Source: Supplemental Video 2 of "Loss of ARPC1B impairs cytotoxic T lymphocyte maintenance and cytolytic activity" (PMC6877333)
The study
The authors ask what the Arp2/3 complex, which nucleates branched actin filaments, does in CD8 cytotoxic T lymphocytes (CTLs). They use a small-molecule inhibitor on mouse CTLs, and CTLs from patients lacking one Arp2/3 subunit.

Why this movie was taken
It is the inhibitor half of a pair; the other movie uses the inactive control compound CK689. A mouse OT-I CTL, specific for an ovalbumin peptide, is filmed with an EL4 target cell pulsed with that peptide, in the presence of CK666, which holds Arp2/3 inactive. Green is EGFP-Lifeact (F-actin in the CTL), red is PACT-mRFP (centrosome marker), blue is Farnesyl-5-TagBFP2 (target cell). Cells are on ICAM-1-coated glass at 37°C. Single panel, projection of spinning-disk confocal stacks (0.8 µm steps). The legend gives 10 s per frame for 10 min; the general methods say 12 s. No clock or scale bar is visible in the two frames checked.

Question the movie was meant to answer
How do actin and the centrosome in the CTL behave during an encounter with a target cell when Arp2/3 is inhibited?

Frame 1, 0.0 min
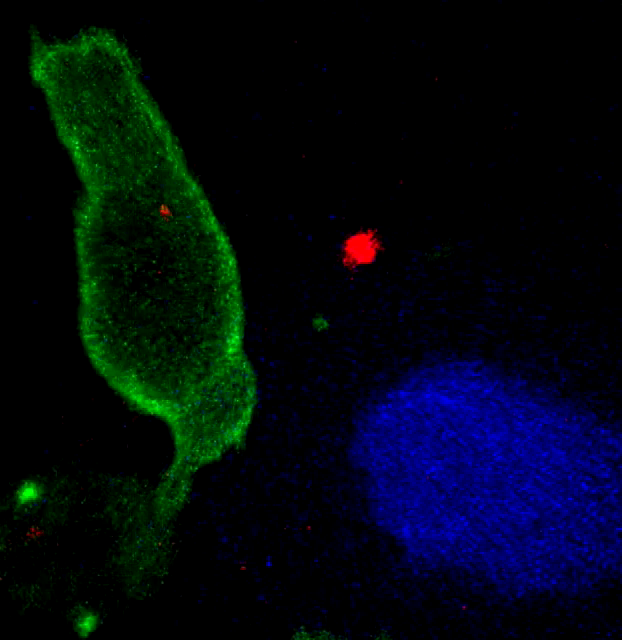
The cytotoxic T cell has not yet engaged its target: a dark gap separates its Lifeact-labelled cortex from the EL4 cell's farnesyl-tagged membrane. Normally a CTL crawls behind a lamellipodium of Arp2/3-branched actin. When its receptor recognises peptide on MHC, actin spreads across the contact and then clears from the centre, while the centrosome moves up to the membrane and focuses microtubules there, so that lytic granules are delivered to the synapse. CK666 holds Arp2/3 inactive, so the movie asks which of these steps survive on actin built by other nucleators, such as formins.

For now the CTL is elongated and polarised, with F-actin in a continuous cortical rim around an actin-poor interior, probably filled largely by the nucleus. One end is blunt with a small spike, and the other narrows to a thin process; neither carries a broad, actin-rich lamellipodium. That fits Arp2/3 inhibition, though a single frame cannot show it or tell front from rear. A faint PACT spot well inside the cell is probably its centrosome, not docked at any membrane. The much brighter PACT-channel body lies outside the Lifeact outline, so it is not this CTL's centrosome and may be debris. A dimmer Lifeact-positive cell appears to lie beside the thin process.

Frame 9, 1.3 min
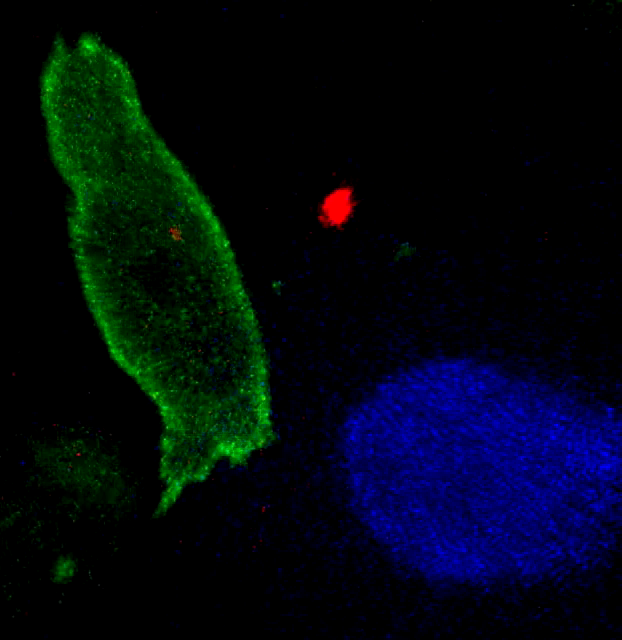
The CTL has pushed its cell body into the end nearer the target without yet making contact. The waist that set off the small terminal lobe fills out within about half a minute, and the actin-poor interior then extends toward that end. Actomyosin squeezing of the cortex probably drives this flow, since contractility does not need Arp2/3. The far end barely moves, so the cell is mostly reshaping rather than crawling.

The widened end becomes ragged: pointed, Lifeact-rich projections flank a concave edge, and the thin process is now a short spike, no longer overlapping the dim neighbour. Spikes in place of a smooth, broad lamellipodium fit formin- or Ena/VASP-built bundles dominating when branching is blocked, although retraction can also leave pointed remnants.

The PACT spot shifts only slightly, along with the body, and stays deep inside. It lies behind the actin-poor region relative to the target-facing end, as in migrating T cells, so that end is probably the front. A dark gap to the EL4 cell persists, so no docking is expected yet.

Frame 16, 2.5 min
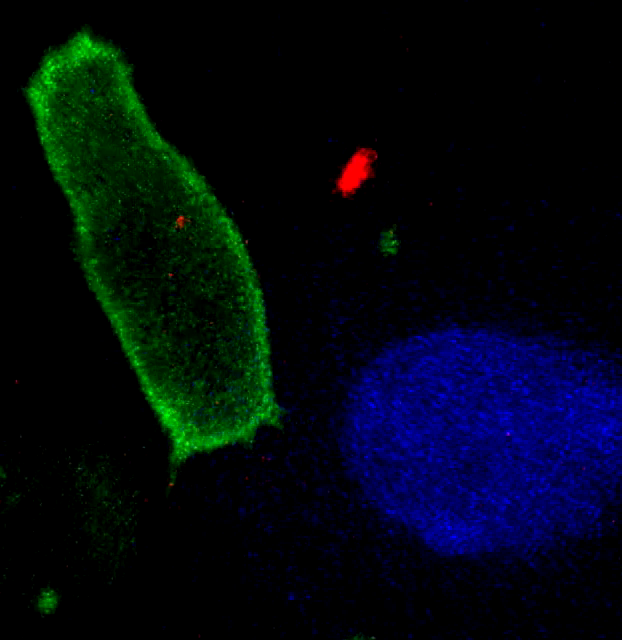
The CTL remains unengaged and is remodelling both ends without advancing. At the target-facing end, the long pointed remnant retracts within about half a minute and the notched edge fills into a blunt, Lifeact-rich margin. Short spikes then come and go along it, and by 2.5 min they sit mainly at its two corners, one a thin filament. Their turnover over tens of seconds shows that actin assembly remains active under CK666, probably through formins or Ena/VASP, yet no broad lamellipodium develops.

The opposite end also widens, with a thicker Lifeact-rich margin and angular corners from about 2.2 min, while the waist below it smooths out. With actin enriched at both poles, my earlier guess that the target-facing end is the front looks less secure. Competing protrusions, or poorly coordinated contractility, could explain the lack of net travel.

The centrosome stays deep in the mid-body. A corner spike points toward the EL4 cell, but a gap remains, so its lack of docking still says nothing about Arp2/3.

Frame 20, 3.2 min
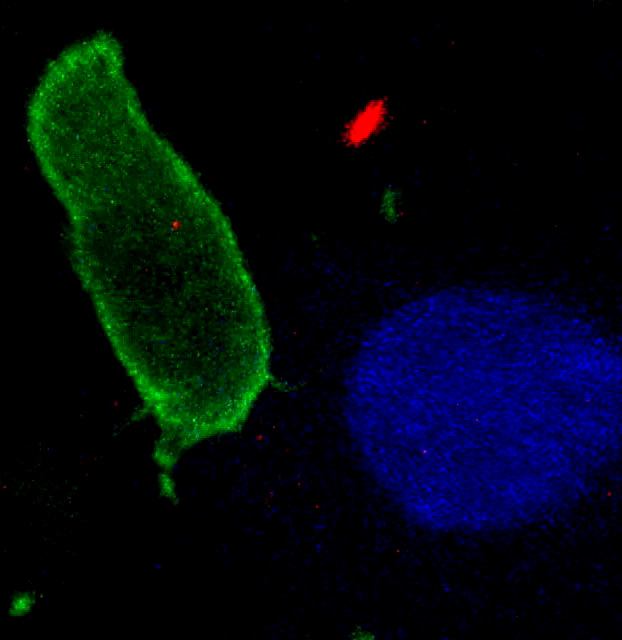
The CTL is now probing with fine filaments rather than a broad front, and one crosses much of the gap to the target. From the corner nearest the EL4 cell, a thin Lifeact-positive filament lengthens over about half a minute, spanning roughly two-thirds of the gap at 3.0 min, then is visibly shorter by 3.2 min. Its tip passes well beyond its starting position, so it is probably a true filopodium built by formins or Ena/VASP, and not just a retraction fibre left behind. Its Lifeact signal fades out before the farnesyl-tagged edge, so I see no contact before it shortens.

At the other corner, the spike thickens into a knobbed process with a fine side branch, while the margin between the corners draws back slightly. This looks partly like a retracting tail, so this end could be a rear, although the centrosome's position behind the actin-poor region argues otherwise.

The EL4 cell shifts alongside the CTL while the CTL stays put, probably held to ICAM-1 by LFA-1. The centrosome remains in the mid-body, as expected without a synapse.

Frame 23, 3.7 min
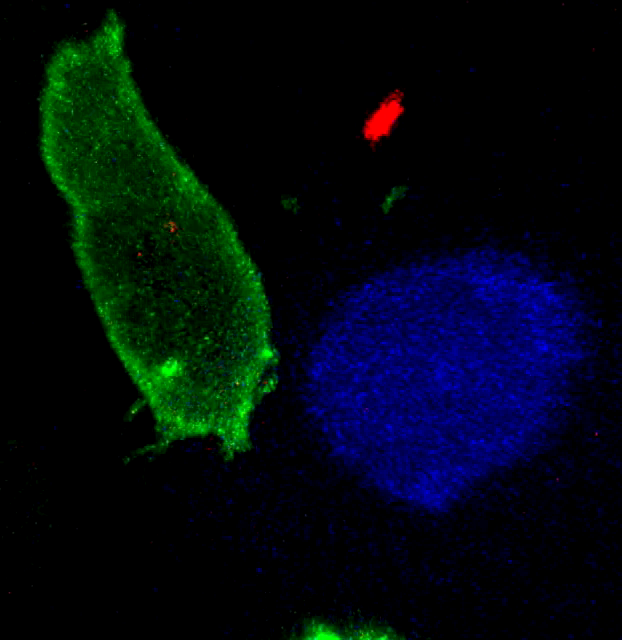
The gap between killer and target has roughly halved, mainly because the EL4 cell moved. Its near edge advances mostly in the last 10 s or so as its body becomes pointed at one end, while the CTL barely travels. I see no Lifeact bridge that could have pulled it in, so the target's own movement or drift is likelier.

The CTL keeps exchanging spikes. The filament that probed toward the target shortens to a stub, leaving small Lifeact-rich knobs on that flank, while a blunt projection grows from the nearer corner of the ragged end. The knobbed process at the other corner disappears by 3.7 min, leaving finer filaments, and a new spike extends from the opposite pole. Protrusion at both poles again fits poorly coordinated polarity under CK666.

A Lifeact focus strengthens inside the ragged end from 3.3 min; it could be a local actin aggregate or a protrusion seen end-on. The centrosome signal is fainter but still mid-body, so recruitment has not begun.

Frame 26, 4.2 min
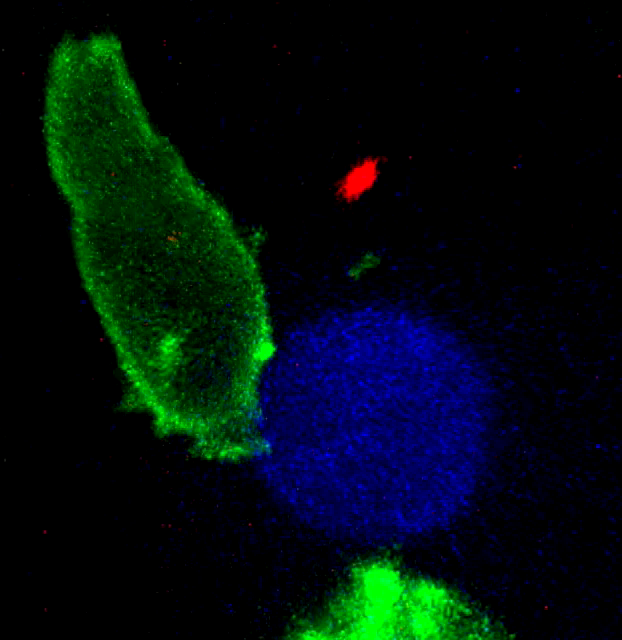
The CTL and its target now make their first clear contact, in the last 10 s or so. The EL4 cell does most of the travelling: it rounds up early, comes within a sliver of the CTL's flank knobs at 3.8 min, draws back slightly by 4.0 min, then moves abruptly until its farnesyl-tagged edge abuts the flank and the corner of the CTL's ragged end. Slight signal overlap there suggests close apposition, although a projection can superimpose membranes at different heights.

The CTL meets it with a short, broadened, ruffled Lifeact-rich projection from that corner. The small flank knobs condense into one bright actin focus by 4.0 min, before clear contact but just after the near-touch. A brief brush with the target could have triggered this through receptor signalling, or the knobs could simply have retracted; the movie cannot separate these. No spreading or central actin clearance is visible yet. The opposite pole's spike retracts, and the PACT spot remains faint and mid-body. From now on, centrosome docking becomes a meaningful test.

A much brighter Lifeact-positive cell, probably another CTL, closes in on the target's far side. It could be helping to draw the EL4 cell along, but I see no firm attachment.

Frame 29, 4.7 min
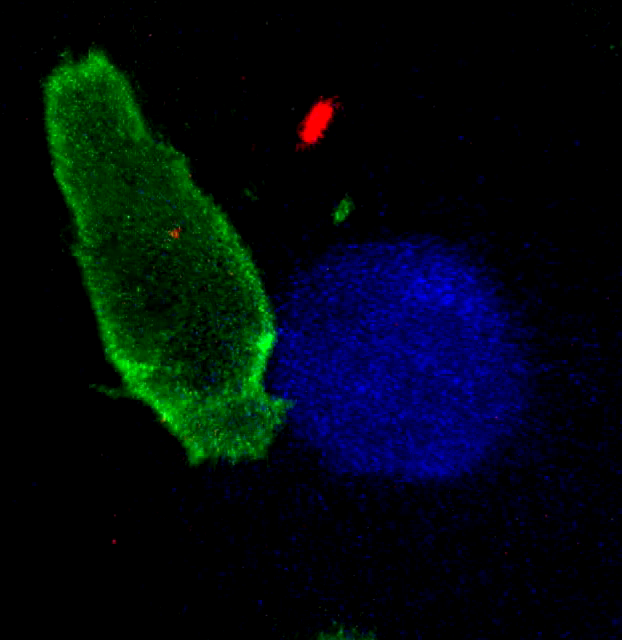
The CTL's first contact deepens, then loosens before a stable synapse forms. Farnesyl signal overlaps the CTL's end more broadly through 4.5 min, but in the last 10 s or so the EL4 cell shifts abruptly and most of that overlap disappears. The cells still appear to touch, chiefly at a projection from the ragged end. Adhesion is probably weak, perhaps because actin is not reinforcing LFA-1 well under CK666, although the target's own movement could also peel it away.

Around the contact, the actin focus lengthens into a cortical band, while the CTL's end becomes a Lifeact-filled lobe with a narrowed neck. This may be an early receptor response or continued reshaping. The internal focus merges with the cortex facing away from the target, where a thin spike extends, so actin is not concentrating only at the contact. I see no central clearance.

The PACT spot brightens but stays mid-body. The bright neighbour withdraws, weakening my suggestion that it helped move the target.

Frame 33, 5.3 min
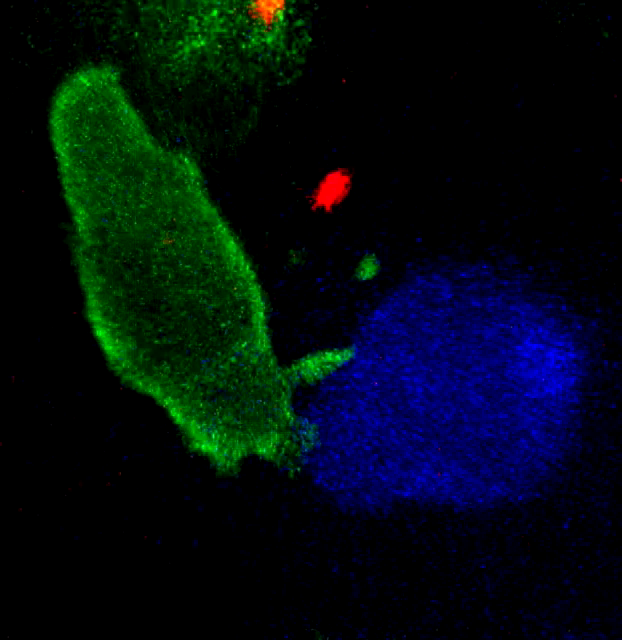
The CTL loses its first contact, then re-engages the EL4 cell at two narrow sites. The target's edge withdraws and a clear gap opens by 4.8 min, so that adhesion was transient. The projection that held on last keeps a thin tip, and from it a Lifeact-positive process lengthens by 5.0 min; by 5.2 min the target has moved back and the tip meets its farnesyl-tagged membrane, then the process thickens by 5.3 min. Formins or Ena/VASP probably build it, so actin-based probing persists under CK666, here from the site of the failed contact. A second contact forms at the ragged end, where the target bulges toward the CTL while its far side does not follow. Adhesion may be pulling out the membrane, or the target may be protruding itself.

The actin band that I thought might be an early receptor response fades, the neck fills out and the away-facing spike retracts. Lifeact stays strongest along the away-facing cortex, with no organised ring at the contact. The centrosome remains mid-body and becomes very faint, but this renewed contact is only seconds old. Another, blurred Lifeact-positive cell arrives near the opposite pole; its bright PACT signal is separate from this CTL's.

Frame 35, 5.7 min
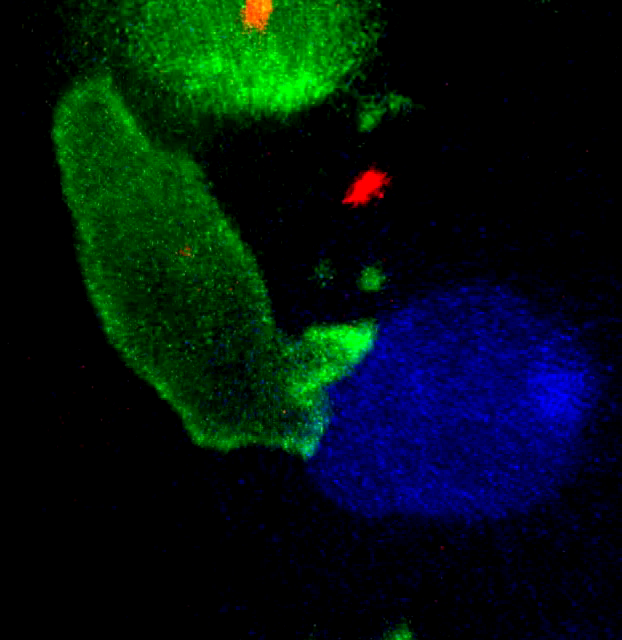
The CTL is turning its two narrow contacts into one broader attachment to the EL4 cell. The flank process widens from its base by 5.5 min. By 5.7 min it is a Lifeact-rich wedge pressed against the farnesyl-tagged edge, and the gap separating it from the lower contact has largely closed. The target shifts slightly away, yet the contacts follow it, so adhesion holds better than in the first encounter.

Receptor signalling and LFA-1 probably now favour protrusion here: the away-facing cortex dims and the ragged end smooths while Lifeact strengthens at the contact. Formins could build this wedge, but residual Arp2/3 activity is possible, so CK666 has not abolished broad protrusion. Actin is uneven, brightest in the upper wedge and weaker toward the lower corner, which is not yet a ring or central clearance.

The centrosome drifts slightly toward the contact, a little more than the body moves, but stays mid-cell and undocked. The neighbouring Lifeact-positive cell advances behind a broad, bright margin.

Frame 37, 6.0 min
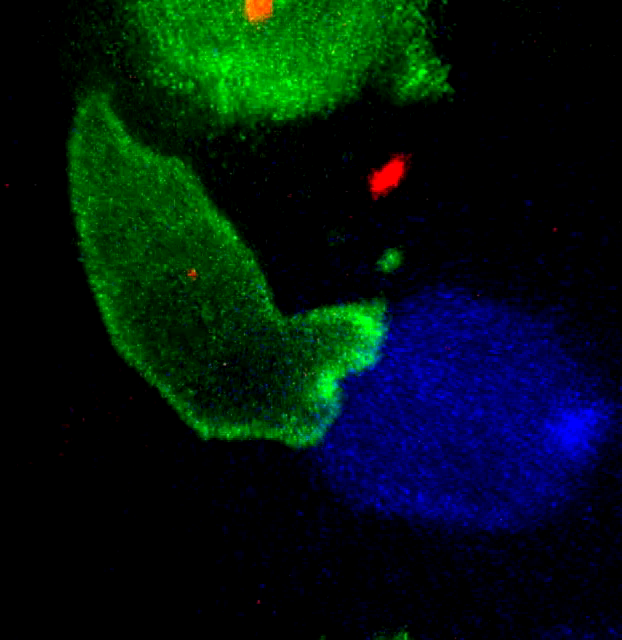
The CTL is consolidating its attachment to the EL4 cell by pushing cytoplasm and cell body into it. The flank wedge broadens into a wide lobe that merges with the lower contact. Its interior becomes actin-poor while Lifeact concentrates in a scalloped band against the farnesyl-tagged edge, brightest in the upper lobe and at a notch below it. The opposite pole tapers and draws in, probably by myosin contractility, so for the first time the cell reshapes mainly toward its target. Receptor and LFA-1 signalling could give this direction; formins or residual Arp2/3 activity could supply the actin.

The hollowing lies behind the contact, so it is not yet synaptic actin clearance; the band remains along the interface.

The PACT spot sharpens and moves toward the contact end, mostly alongside the shifting body. It gains little on the interface and remains deep, undocked. That is not yet a defect: this attachment is less than a minute old, and in untreated CTLs the centrosome takes about 6 min on average to reach the synapse (PMC4448150).

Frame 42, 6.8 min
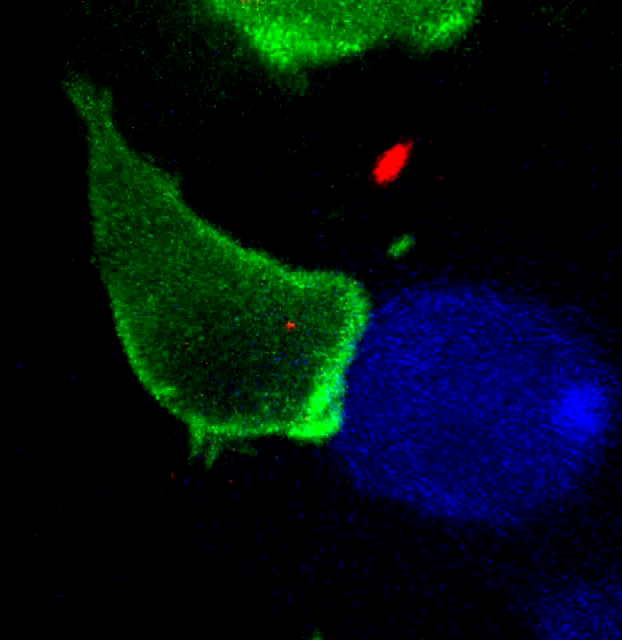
The CTL is now moving its centrosome toward the EL4 cell, so this step can proceed under CK666. The PACT spot advances in every frame and cuts its distance to the interface by more than half, while the contact edge itself hardly advances. Body flow into the lobe carries it only part of the way: from 6.3 to 6.8 min the cell's centre shifts about a fifth as far as the spot. Microtubule pulling, in other T cells attributed to dynein at the synapse, probably contributes. It has yet to reach the membrane, but this attachment is only about 1.6 min old, so nothing suggests delay.

The interface flattens as the notch fills in. Lifeact dims in the upper lobe and, from about 6.5 min, concentrates at the lower corner. That could be early outward clearance of synaptic actin, but it is lopsided, and a band still lines the contact.

The opposite pole narrows into a forked tail, probably by myosin contraction against adhesions. Short spikes on the lower edge away from the target show that unbranched protrusion continues.

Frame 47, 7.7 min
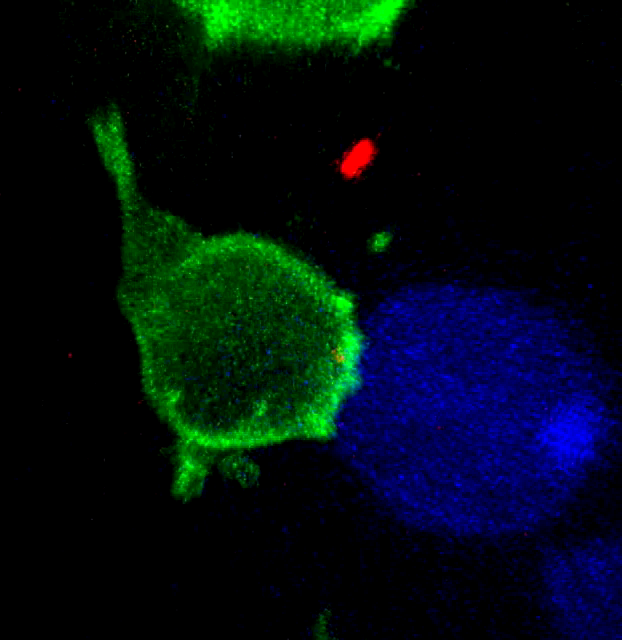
The CTL brings its centrosome to the synapse under CK666, and does so quickly. The PACT spot crosses most of the remaining distance by about 7.2 min, some 2 min after the lasting contact began, then stays beside the contact's Lifeact band through 7.7 min. Untreated CTLs average about 6 min for this journey, starting from the uropod (PMC4448150); this centrosome started mid-body, so its path may have been shorter. Fast travel followed by holding fits microtubule pulling and capture at the synapse, probably by dynein. This projection cannot prove membrane docking, and lytic granules are unlabelled, so secretion remains untested.

Synaptic actin does not clear around the centrosome. The lower-corner focus fades and Lifeact becomes a more even, scalloped band with bright patches, weakening my early-clearance suggestion at 6.8 min. Docking and actin clearance may be separable when Arp2/3 is inhibited, although clearance could be late or hidden side-on.

The CTL rounds up against its target, leaving a narrow, stalk-like tail, probably through myosin contraction against a persistent adhesion. On its lower edge, the spikes give way to a thick process and a small rounded body, perhaps a bleb or membrane fragment.

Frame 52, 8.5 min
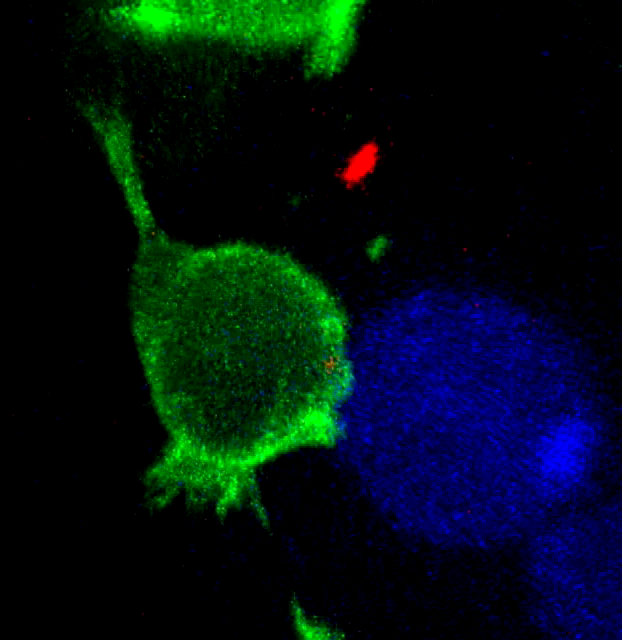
The CTL holds its centrosome at the synapse while actin beside it begins to thin, so partial clearance may be starting under CK666. The PACT spot shifts only as the contact edge does, which fits continued microtubule anchoring. From about 8.0 min the Lifeact band next to it dims, and by 8.3-8.5 min brighter patches lie above it and, most strongly, at the lower corner. That tempers my 7.7 min statement that actin does not clear, although the gap is incomplete and lopsided, and a side-on projection cannot show a ring.

Away from the target, the CTL builds a fan of Lifeact-rich spikes along its lower edge. The small rounded body becomes part of this fan, so it was probably a protrusion rather than a detached fragment. Formin- or Ena/VASP-built bundles could produce these spikes, showing that protrusion is not confined to the synapse. The shoulder drains into the rounded body while the tail stays extended, probably still anchored. The EL4 cell shows no obvious blebbing, so killing remains untested.

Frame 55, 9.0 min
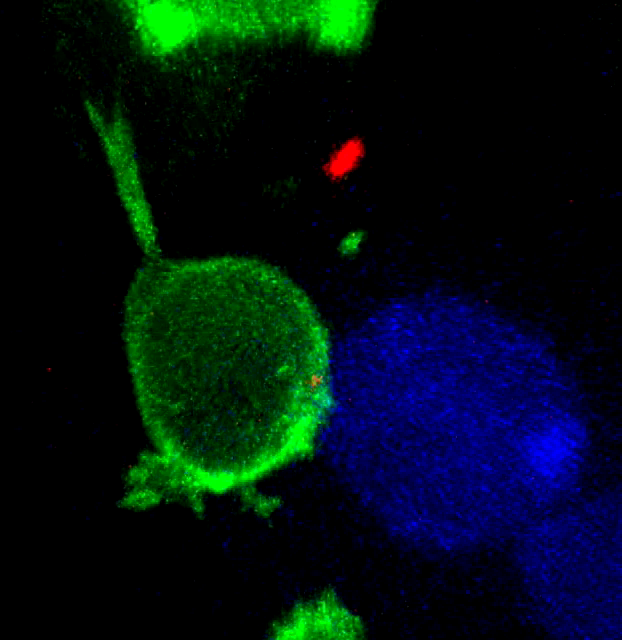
The CTL is tightening into a sphere while keeping its centrosome at the synapse, probably because myosin-driven cortical tension now outweighs protrusion. The shoulder below the tail empties by 9.0 min and the angular lower corner of the contact is drawn into a smooth outline, while the forked tail stays in place, presumably still anchored. The contact edge pulls back and the EL4 cell shifts with it, so adhesion seems to hold, although nearby debris moves similarly and could reflect flow. Farnesyl overlap is now mostly limited to a small area just below the centrosome, suggesting a narrower contact.

Partial clearance has not matured. Lifeact beside the PACT spot bottoms out around 8.5-8.7 min, roughly 40% below its level at 7.7 min yet still brighter than the cortex away from the target, and is already partly restored by 9.0 min. In untreated CTLs the synaptic centre falls below the rest of the cell body (PMC4448150). The lower patch thins along the cortex without forming a ring. The spike fan shrinks into knobbed stubs as a bright actin focus forms at its base, consistent with bundles retracting into a contracting cortex. A small Lifeact spot appears just behind the centrosome, perhaps an actin-coated vesicle or a membrane fold.

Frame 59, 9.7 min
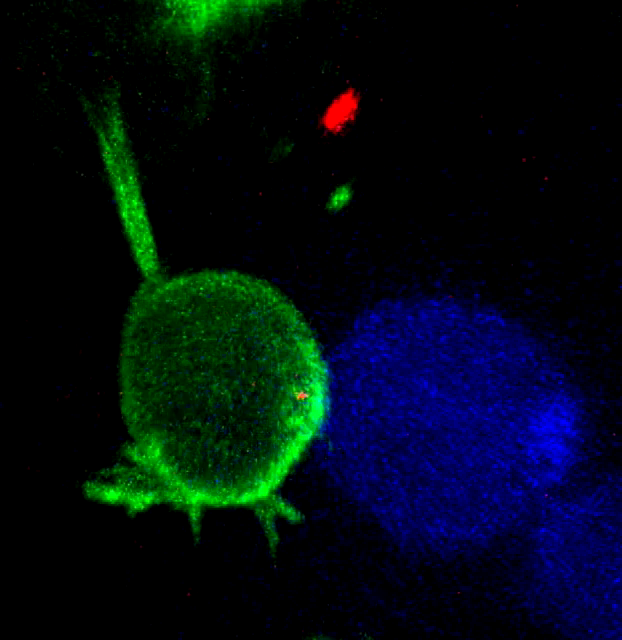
The CTL keeps its polarity toward the EL4 cell, while actin at the synapse refills completely. Lifeact beside the PACT spot climbs through the interval, and by 9.7 min a bright, nearly continuous band runs between the spot and the contact edge, at least as strong as before the thinning. The earlier dimming was therefore brief and partial. It could have been a fluctuation, or a shallow version of the depletion and recovery that untreated CTLs show, in which actin returns after secretion and microtubules leave the contact (PMC4448150); without a granule marker I cannot tell. The centrosome stays at the contact side but in the last 10 s or so comes to sit slightly deeper than at 9.0 min. The refilled cortex may be pushing it back, or its microtubule tether may be loosening. Farnesyl overlap is almost gone although the cells still abut, fitting a shallow contact.

The lower edge protrudes again: the actin focus spreads along the cortex, the far spike cluster lengthens, and thin spikes grow from the stubs, so the retraction I noted at 9.0 min was temporary. Formin or Ena/VASP bundles probably supply this growth. The tail stretches as the body shifts away from its tip, consistent with anchorage. Nearby debris moves the opposite way, which weakens the flow explanation. The target stays rounded without obvious blebbing.

